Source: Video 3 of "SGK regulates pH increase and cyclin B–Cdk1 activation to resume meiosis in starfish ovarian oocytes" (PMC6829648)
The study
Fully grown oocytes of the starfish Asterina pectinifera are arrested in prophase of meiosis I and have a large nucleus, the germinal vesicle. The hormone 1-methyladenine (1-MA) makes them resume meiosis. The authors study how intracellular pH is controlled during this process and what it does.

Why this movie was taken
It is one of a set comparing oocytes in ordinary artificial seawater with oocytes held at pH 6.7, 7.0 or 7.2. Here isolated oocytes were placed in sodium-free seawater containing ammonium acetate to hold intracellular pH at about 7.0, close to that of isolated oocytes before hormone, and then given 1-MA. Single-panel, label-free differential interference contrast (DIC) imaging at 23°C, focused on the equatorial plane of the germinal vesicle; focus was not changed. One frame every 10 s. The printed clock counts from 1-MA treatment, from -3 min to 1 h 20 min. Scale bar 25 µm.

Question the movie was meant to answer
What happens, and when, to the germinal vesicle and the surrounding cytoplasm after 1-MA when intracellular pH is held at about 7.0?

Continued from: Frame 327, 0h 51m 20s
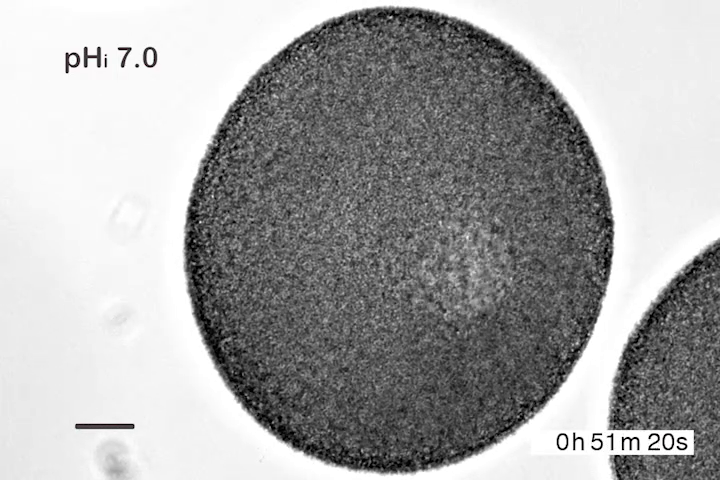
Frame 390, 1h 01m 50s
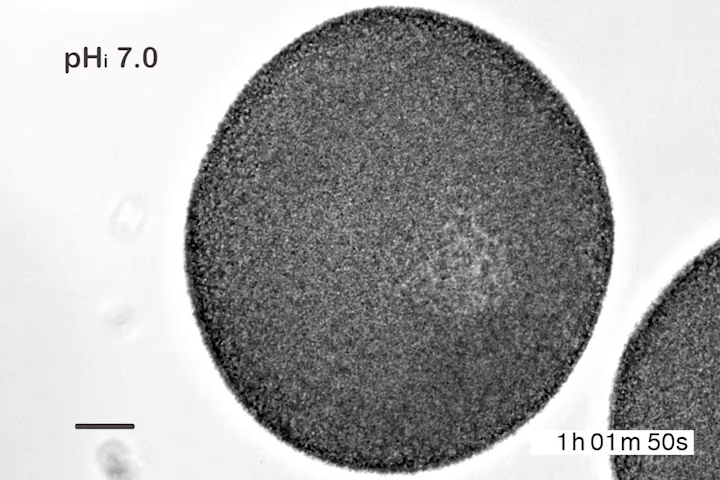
The oocyte continues to blend its former nuclear contents into the cytoplasm, but has slowed further: over these 10.5 min the remaining patch became only slightly fainter and more broken up. Its clear pockets are now small and threaded with granules, its edge hard to define, and its width still a little over 40 µm. The patch stays off-centre in a cell of unchanged outline, so no bulk flow or contraction is carrying it away. Granules and residual nuclear material probably intermingle by diffusion and small local movements, which become less visible as the two compartments grow alike.

A trace of the germinal vesicle therefore persists about 47 min after envelope failure, more than 20 min after the matching patch vanished in the ordinary-seawater oocyte. At pH 7.0, breakdown occurred, but complete mixing is delayed. No polar body is visible. In other starfish oocytes the first usually forms around an hour or more after 1-MA, so its absence is not yet informative, and it could also form outside this focal plane.

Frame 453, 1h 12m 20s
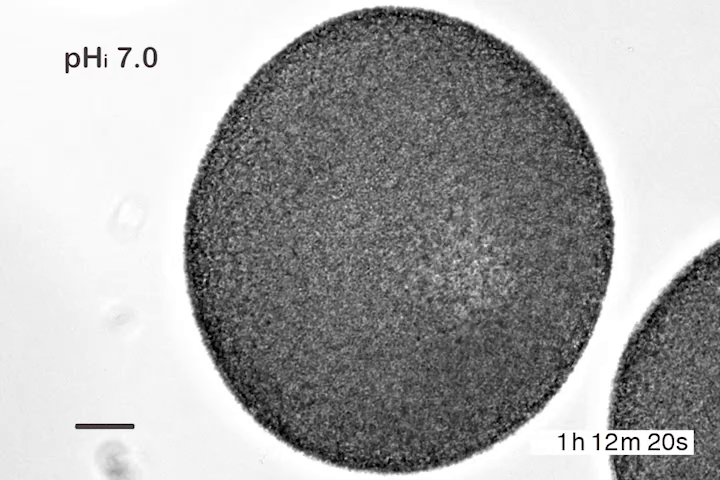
The oocyte has almost stopped changing in these 10.5 min, with no new event in the former nuclear region. The clear pockets and the granular strands between them have broken into a finer, more even speckle, mostly by about 1 h 7 min, with little change since. The patch remains about 40 µm wide and off-centre, and its overall pallor has not declined. Granules have therefore intermingled locally, probably by diffusion and small cytoplasmic movements, but the region has not become as dense as the rest of the cytoplasm.

About 57 min after the envelope failed, a trace of the germinal vesicle therefore persists. At pH 7.0, breakdown was prompt but final mixing has stalled or become very slow, long after the ordinary-seawater oocyte had completed it.

The cortex nearest the patch, the presumed animal pole, shows no clear bulge or polar body at 72 min. From other work, starfish oocytes held near pH 6.9 arrest at metaphase I (PMC7072822), so a polar body may not be due at this clamp. Meiosis I could also be running late, or the polar body could form outside this plane.

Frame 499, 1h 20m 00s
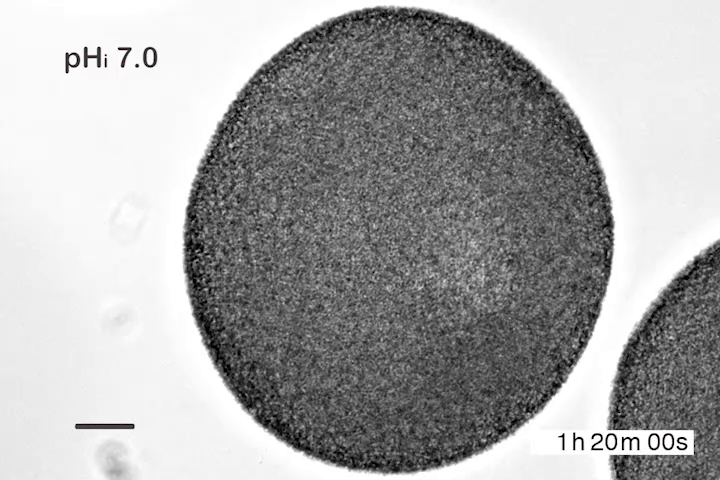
The oocyte ends the movie with granules throughout its former nuclear region but with that region still paler than the cytoplasm around it, about 65 min after the envelope failed. The clear pockets gave way to a fine, even speckle with some flicker, while the pallor of the patch held steady. The patch neither spread nor moved, and the cell outline was stable, which fits local intermingling by diffusion and small cytoplasmic movements. The lingering pallor might mark a region still poor in yolk granules, even if soluble nuclear proteins mixed long ago; DIC cannot tell these apart.

No polar body or cortical bulge is visible at 80 min. An arrest at metaphase I would fit other work on oocytes held near pH 6.9 (PMC7072822), but meiosis I may instead be late, or the polar body may lie outside this plane.

At pH 7.0, then, 1-MA triggered envelope breakdown at about 14.5–15 min, only about a minute after the ordinary-seawater oocyte, so the usual alkalinisation was not needed for that step. Final mixing was slow: the patch vanished by about 38 min in ordinary seawater, was faint by 50–55 min at pH 7.2, and still excluded granules at 80 min at pH 6.7.

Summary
The oocyte is arrested in prophase I, and its nuclear envelope separates clear nucleoplasm from granule-rich cytoplasm. From other work, 1-MA activates SGK, which shifts the Cdc25–Myt1 balance until cyclin B–Cdk1 switches on, and this does not require the accompanying pH rise (PMC7072822). None of these molecules is visible here.

The germinal vesicle, about 80 µm across, stayed intact through the baseline and for 14 min after hormone, with small shifts best explained by drift and rolling. The envelope faded at 14 min 30 s and was largely gone by 15 min. Granule-rich cytoplasm then advanced from all around, narrowing the clear region to about 60 µm by 17 min 50 s, 54 µm by 19 min 50 s and 47 µm by about 22 min, where it nearly stopped for some 10 min. The nucleolus paled as soon as the envelope failed but kept its outline until about 26 min. From about 33–37 min granules appeared throughout the region, which broke into a patchwork and then a fine speckle. Its pallor declined until about 62 min and then held steady, leaving an off-centre pale patch at 80 min. No polar body was seen.

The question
The movie answers this for one cell. With pH held at about 7.0 the envelope is intact at 13 min 40 s, fading at 14 min 30 s and largely gone at 15 min. Breakdown therefore did not need the usual alkalinisation: the ordinary-seawater oocyte of the same set lost its envelope from about 13 min 40 s and the pH 7.2 oocyte from about 13 min 20 s. Cytoplasm then replaced the clear region, as the 17 min 50 s, 30 min 20 s and 40 min 50 s frames show.

Mixing, unlike breakdown, was clearly slow. In ordinary seawater granules filled the region by about 30 min and the patch vanished by about 38 min; at pH 7.2 only a faint patch remained at 50–55 min; at pH 6.7 the envelope failed at about 20 min and granules were still excluded at 80 min. The pH 7.0 oocyte falls between these, so lower pH seems to hinder mixing more than breakdown. Each condition is one oocyte in one plane, with no pH, Cdk1, chromosome or spindle readout, so success of meiosis I remains unknown.

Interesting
1. Mixing had separate phases. The clear region narrowed at about 5 and then 3 µm per minute, stalled for about 10 min, and then filled with granules throughout. The filling began later as pH was lowered from ordinary seawater to 7.2 to 7.0, and did not occur by 80 min at 6.7. In other starfish oocytes a contractile actin network fills the nuclear region after breakdown (PMC5788506), and its disassembly has been proposed to be sensitive to pH (PMC7072822); a persistent network could keep granules out. I am confident of the sequence but not the mechanism, and granules above or below may contribute. Imaging actin and differently sized dextrans in 3D across clamped pH values, with and without actin inhibitors, would test it.

2. The nucleolus paled at envelope failure but outlasted it by about 12 min, against roughly 5 min in ordinary seawater and 9 min at pH 7.2. Loss of its contents may need only exposure to cytoplasm, while its boundary may need longer or higher Cdk1 activity, or a step slowed by low pH. The delay is fairly secure, though loss of focus could contribute to the final disappearance. A nucleolar marker in z-stacks, with a Cdk1 sensor and graded inhibition, would test this.

3. A pale patch persisted for 65 min after envelope failure without moving, although its fine granularity matched the cytoplasm from about 48 min. It may be granule-poor cytoplasm or a residual nuclear matrix. Its presence is clear, its nature a guess. A nuclear-injected soluble tracer, alongside granule and actin labels in pH-clamped and control oocytes, could separate these.

